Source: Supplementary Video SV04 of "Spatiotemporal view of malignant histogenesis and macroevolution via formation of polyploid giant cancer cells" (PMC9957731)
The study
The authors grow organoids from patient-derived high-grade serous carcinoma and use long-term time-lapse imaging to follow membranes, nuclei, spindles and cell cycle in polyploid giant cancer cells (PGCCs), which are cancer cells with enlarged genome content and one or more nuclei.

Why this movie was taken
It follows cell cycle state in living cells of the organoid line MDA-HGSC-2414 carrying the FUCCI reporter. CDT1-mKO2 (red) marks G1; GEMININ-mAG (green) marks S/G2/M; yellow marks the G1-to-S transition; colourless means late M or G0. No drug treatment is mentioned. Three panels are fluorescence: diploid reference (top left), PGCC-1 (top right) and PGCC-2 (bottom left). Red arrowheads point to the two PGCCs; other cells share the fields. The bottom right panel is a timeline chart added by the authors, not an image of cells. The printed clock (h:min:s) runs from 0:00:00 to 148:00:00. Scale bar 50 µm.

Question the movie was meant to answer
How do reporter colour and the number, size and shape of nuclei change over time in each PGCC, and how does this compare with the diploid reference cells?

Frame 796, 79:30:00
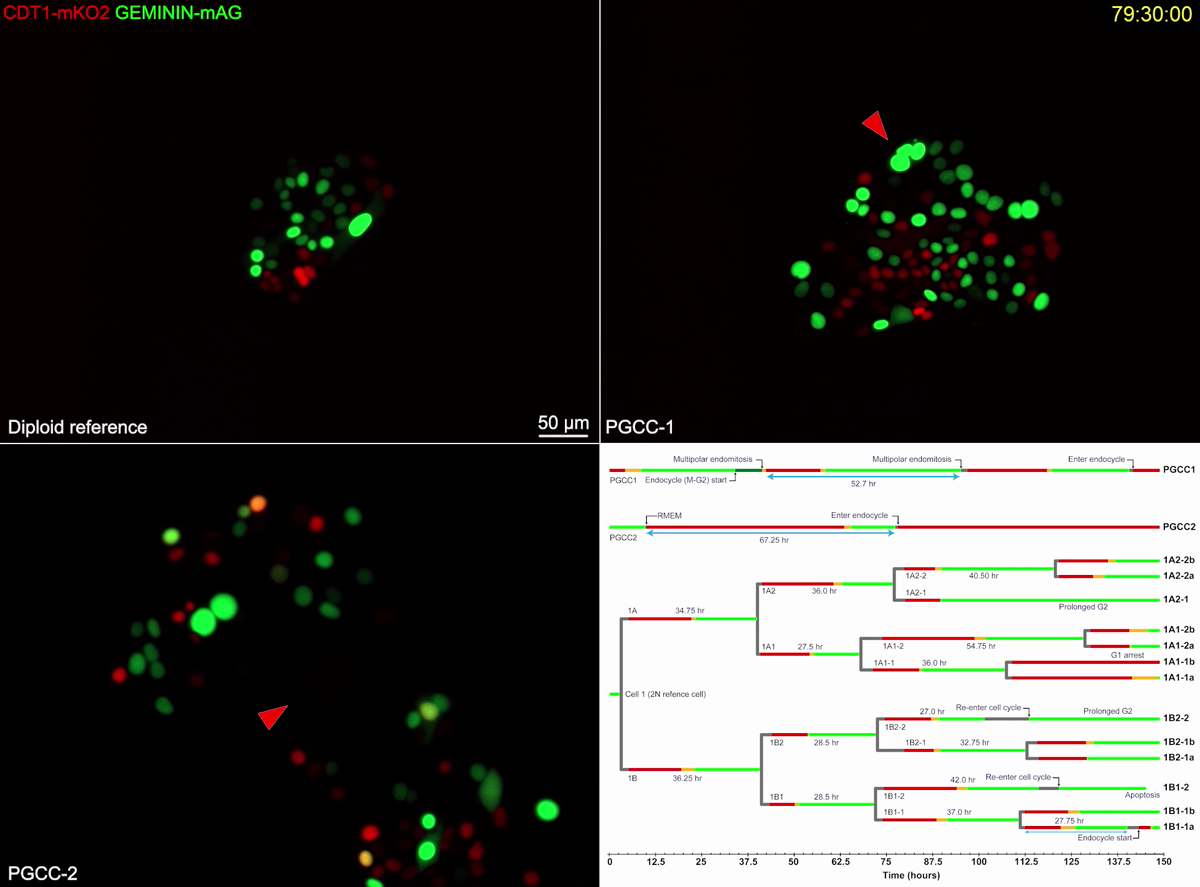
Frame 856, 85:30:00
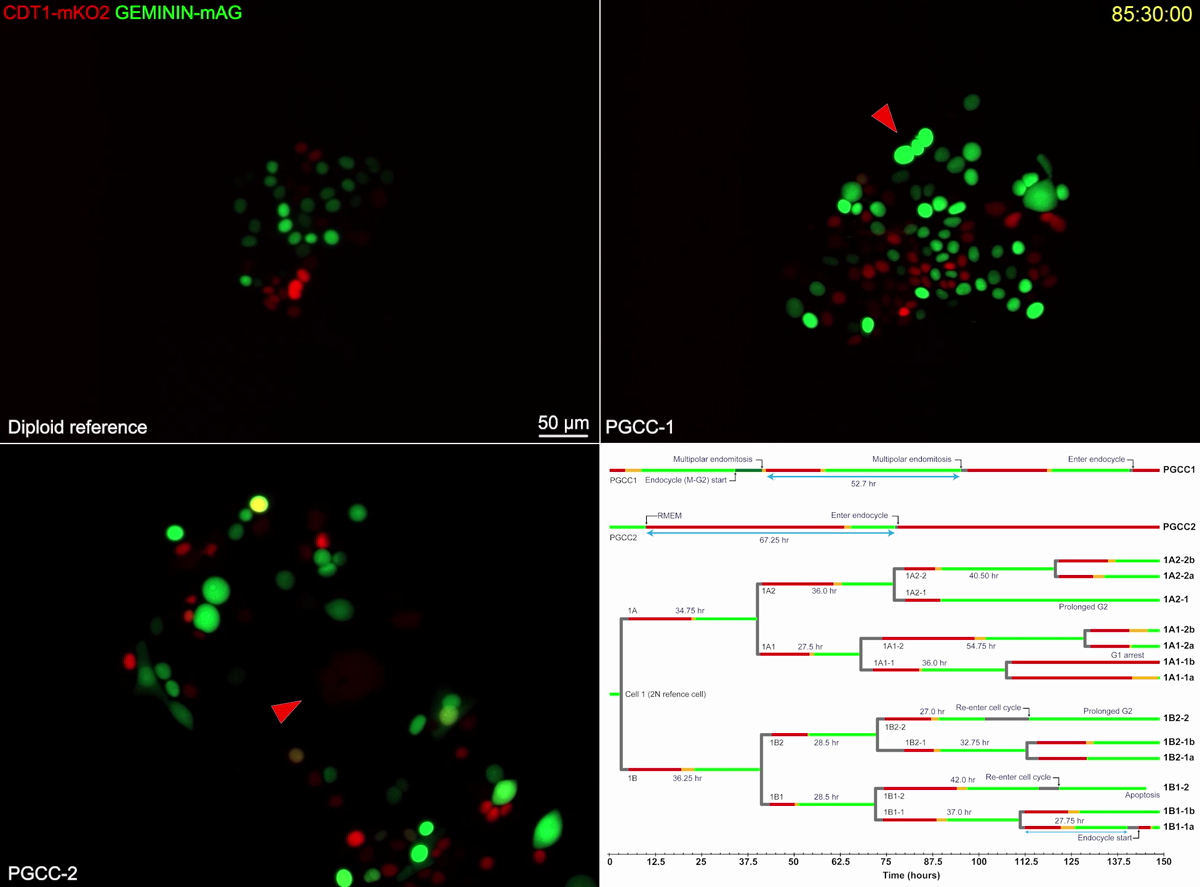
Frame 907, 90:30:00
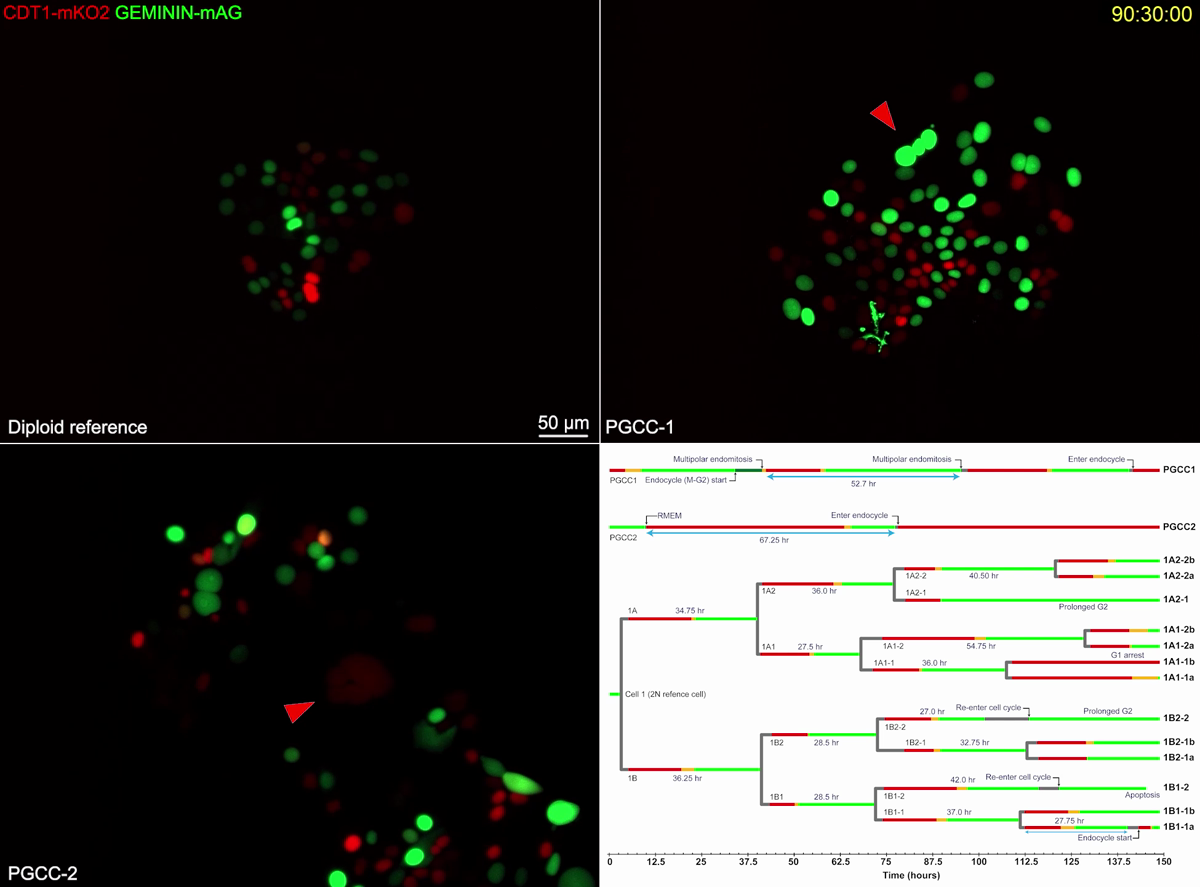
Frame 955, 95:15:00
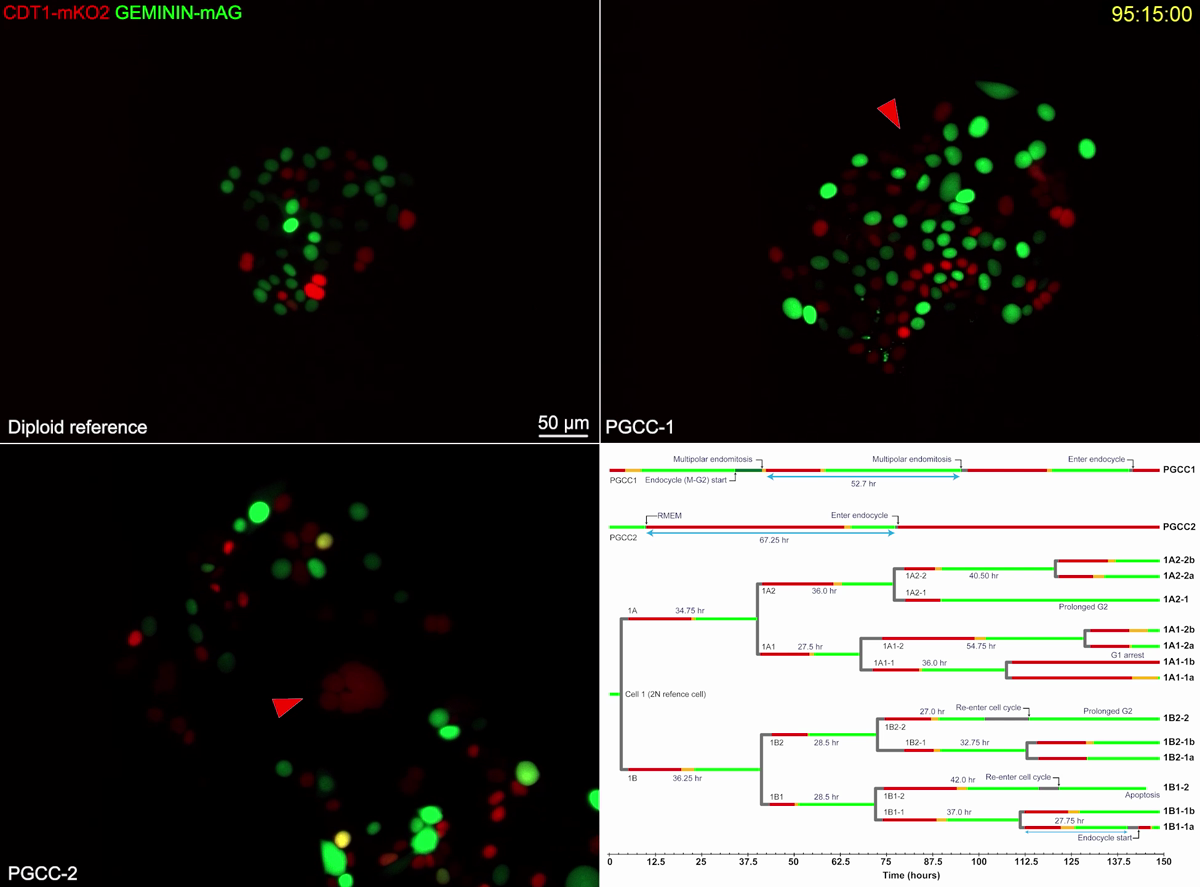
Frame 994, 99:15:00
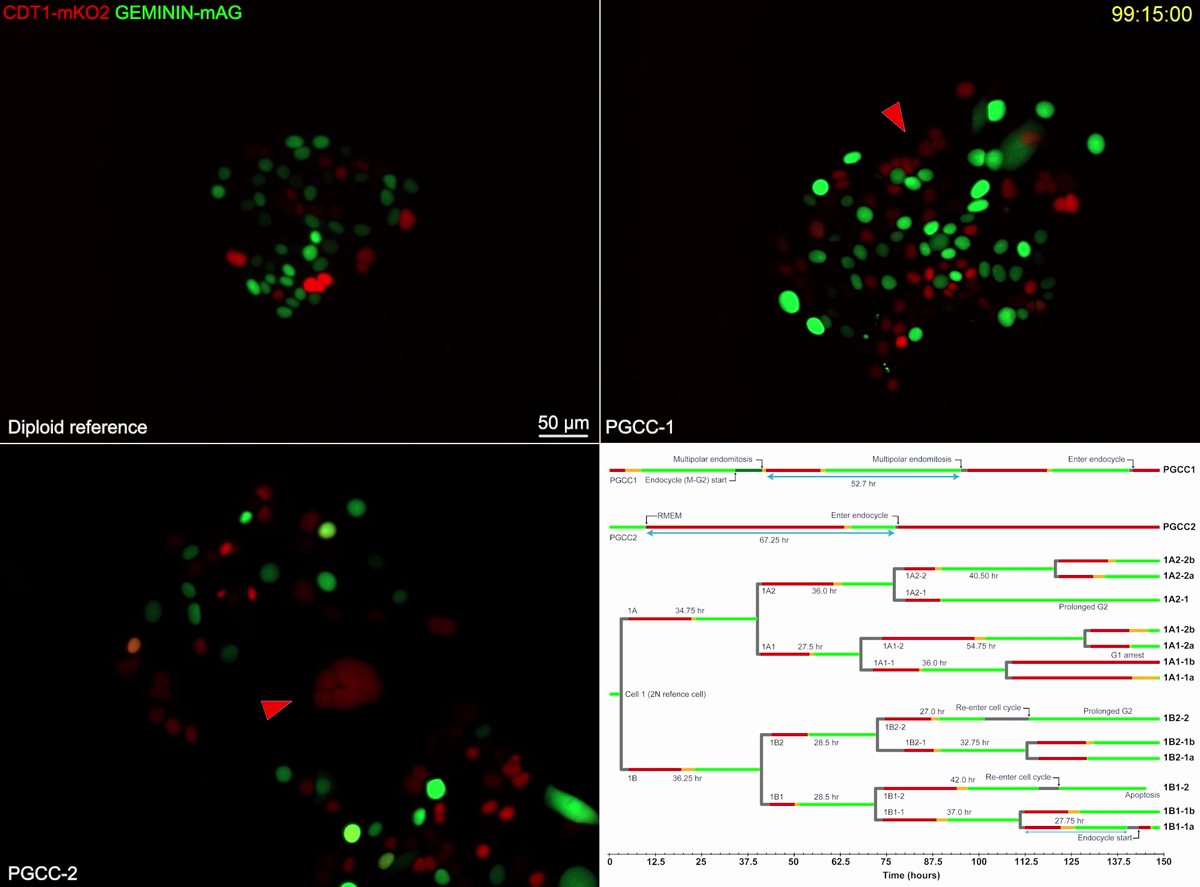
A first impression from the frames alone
Touching nuclei in the 'diploid' organoid wait about two days in G1, re-enter S phase together and then enter mitosis as one cell. Seen: a very bright CDT1 group is present from about 76 h to beyond 128 h, carries both reporters by 133:45, becomes geminin-dominated, gives one angular geminin-filled area about 55 µm wide at 144:30–145:30, and leaves small CDT1-positive nuclei at the site by 148 h. Inference: a spontaneously formed multinucleate cell can leave a G1 comparable to PGCC-2's, so PGCC-2's 70 h G1 need not be permanent arrest. Its S/G2/M, about 11–15 h, is shorter than PGCC-1's, so delay is concentrated before S. Identity across crowded frames is likely but not certain.

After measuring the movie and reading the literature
Many-nucleus cell in 'diploid' organoid waits, then divides
In the organoid shown as the normal 'diploid' comparison, one cell with two or three touching nuclei spent about 60 hours before starting DNA copying, switched its nuclei together to within about an hour, and entered one shared mitosis that left separate groups of small nuclei.

No membrane, DNA or spindle marker was imaged here, so the origin and ploidy of this cell and the cause of its delay cannot be tested. What can be seen is one well-followed event in the panel labelled 'Diploid reference'.

A bright red group of two to three lobes was followed as one object from 73:30 to 144:30. It showed no green until about 125-126 h. The lobes then changed from red to green nearly together: green fractions were 0.52, 0.52 and 0.56 at 133:30, though one lobe led by about an hour at first. Between 144:30 and 144:45 all outlines vanished and geminin filled a single area about 51 µm wide with no visible dividing line. Green was gone by 146:15. Dim red nuclei followed: a connected group of about three lobes, and a round one about 44 µm away. One shared cell at mitosis is the best reading; its final separation is unknown because filming ends.

The story starts before the reported 76 h. A large geminin-filled cell rounded at this place at 64:30 and lost green by 65:15; a two-lobed red body then emerged there. The third nucleus lay about 35 µm away at 70 h and docked at about 73:30. It may be a sister, since it brightened in parallel, but red was present near its path before that mitosis, so fusion with, or engulfment of, a neighbour remains nearly as likely. Counting from 65:15, G1 by colour is about 61 h and the cycle about 80 h. Red could also mean quiescence.

The broader inference is weak. All three multinucleate or lobed cells I followed in this panel switched colour and entered mitosis as units, but only one of three had the long G1; the others reached equal colours about 19 and 25 h after forming, by eye. PGCC-2 had already left a red phase of about 50 h in the published figure, so this cell adds little about whether its later 70 h red phase is permanent. S/G2/M is indeed shorter than PGCC-1's: about 20 h from first green, against roughly 37 h read from the chart.

The source paper is the nearest precedent: joint S entry, multipolar endomitosis, synchrony after entosis, and failed separation of daughters. This cell seems absent from its chart, while the legend presents the panel as canonical mitosis. Related fates after drug, heat or abscission failure are published. What remains is a single extra case and a caution that this reference field contains multinucleate cells.

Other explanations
1. Touching separate cells cycling together (about 10%): for it, the early lag of about 1 h and no membrane label; against it, simultaneous outline loss and undivided green.
2. Third nucleus joined by fusion with, or engulfment of, an unrelated G1 neighbour (about 40% for origin): for it, red there before the 64:30 mitosis, visible docking, and the paper's entosis example; against it, brightening in parallel with the two-lobed body.
3. The lower two lobes are one lobed nucleus: not excluded, they never fully separate. The third body was separate before 73 h.
4. Tracking switch (under 5%): small steps, conspicuous object.
5. Display artefact: red compression affects late brightness and area, not the colour switch. About 13% of kept frame pairs are near-identical; padding is likely and shifts times by at most about one interval.
6. Red as quiescence (G0) rather than G1: not excluded, FUCCI red cannot tell them apart.

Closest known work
Nearest: PMC9957731 (source, opened). Same line and reporter; synchronous S entry, shared multipolar mitosis, long red phase with re-entry, synchrony after entosis. Left as new: one uncharted example in the panel labelled diploid, with a cycle of about 80 h.

PMC5177773 (opened, passages): FUCCI in paclitaxel-induced ovarian giant cells, endocycle and endomitosis. Differs: drug, Hey cell line.

PMC6721694 (opened, passages): live imaging; polyploid cells from cytokinesis failure or fusion divide multipolarly more often. Differs: heat stress.

PMC4416800 (opened, passages): Reed-Sternberg cells by furrow regression/abscission failure; large cells proliferate more slowly (abstract). Differs: lymphoma.

PMC3870723 (sister re-fusion): attempted, unavailable. PMC3208627 and PMC4891019: search abstracts only.

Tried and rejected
First tracker seed and threshold locked on a wrong cell; fixed in a check. Peak tracking of the third nucleus before frame 670 sat on red already present before the mitosis; regional re-measurement did not give a clean onset, and this counts against a sure sister origin. DNA content was not inferred from FUCCI brightness. Post-mitotic nuclei were not given an exact number: thresholding merges lobes and one blob in a check includes neighbouring nuclei. A general rule that multinucleate cells wait long in G1 was rejected at 1 of 3. PNAS re-fusion paper unavailable.

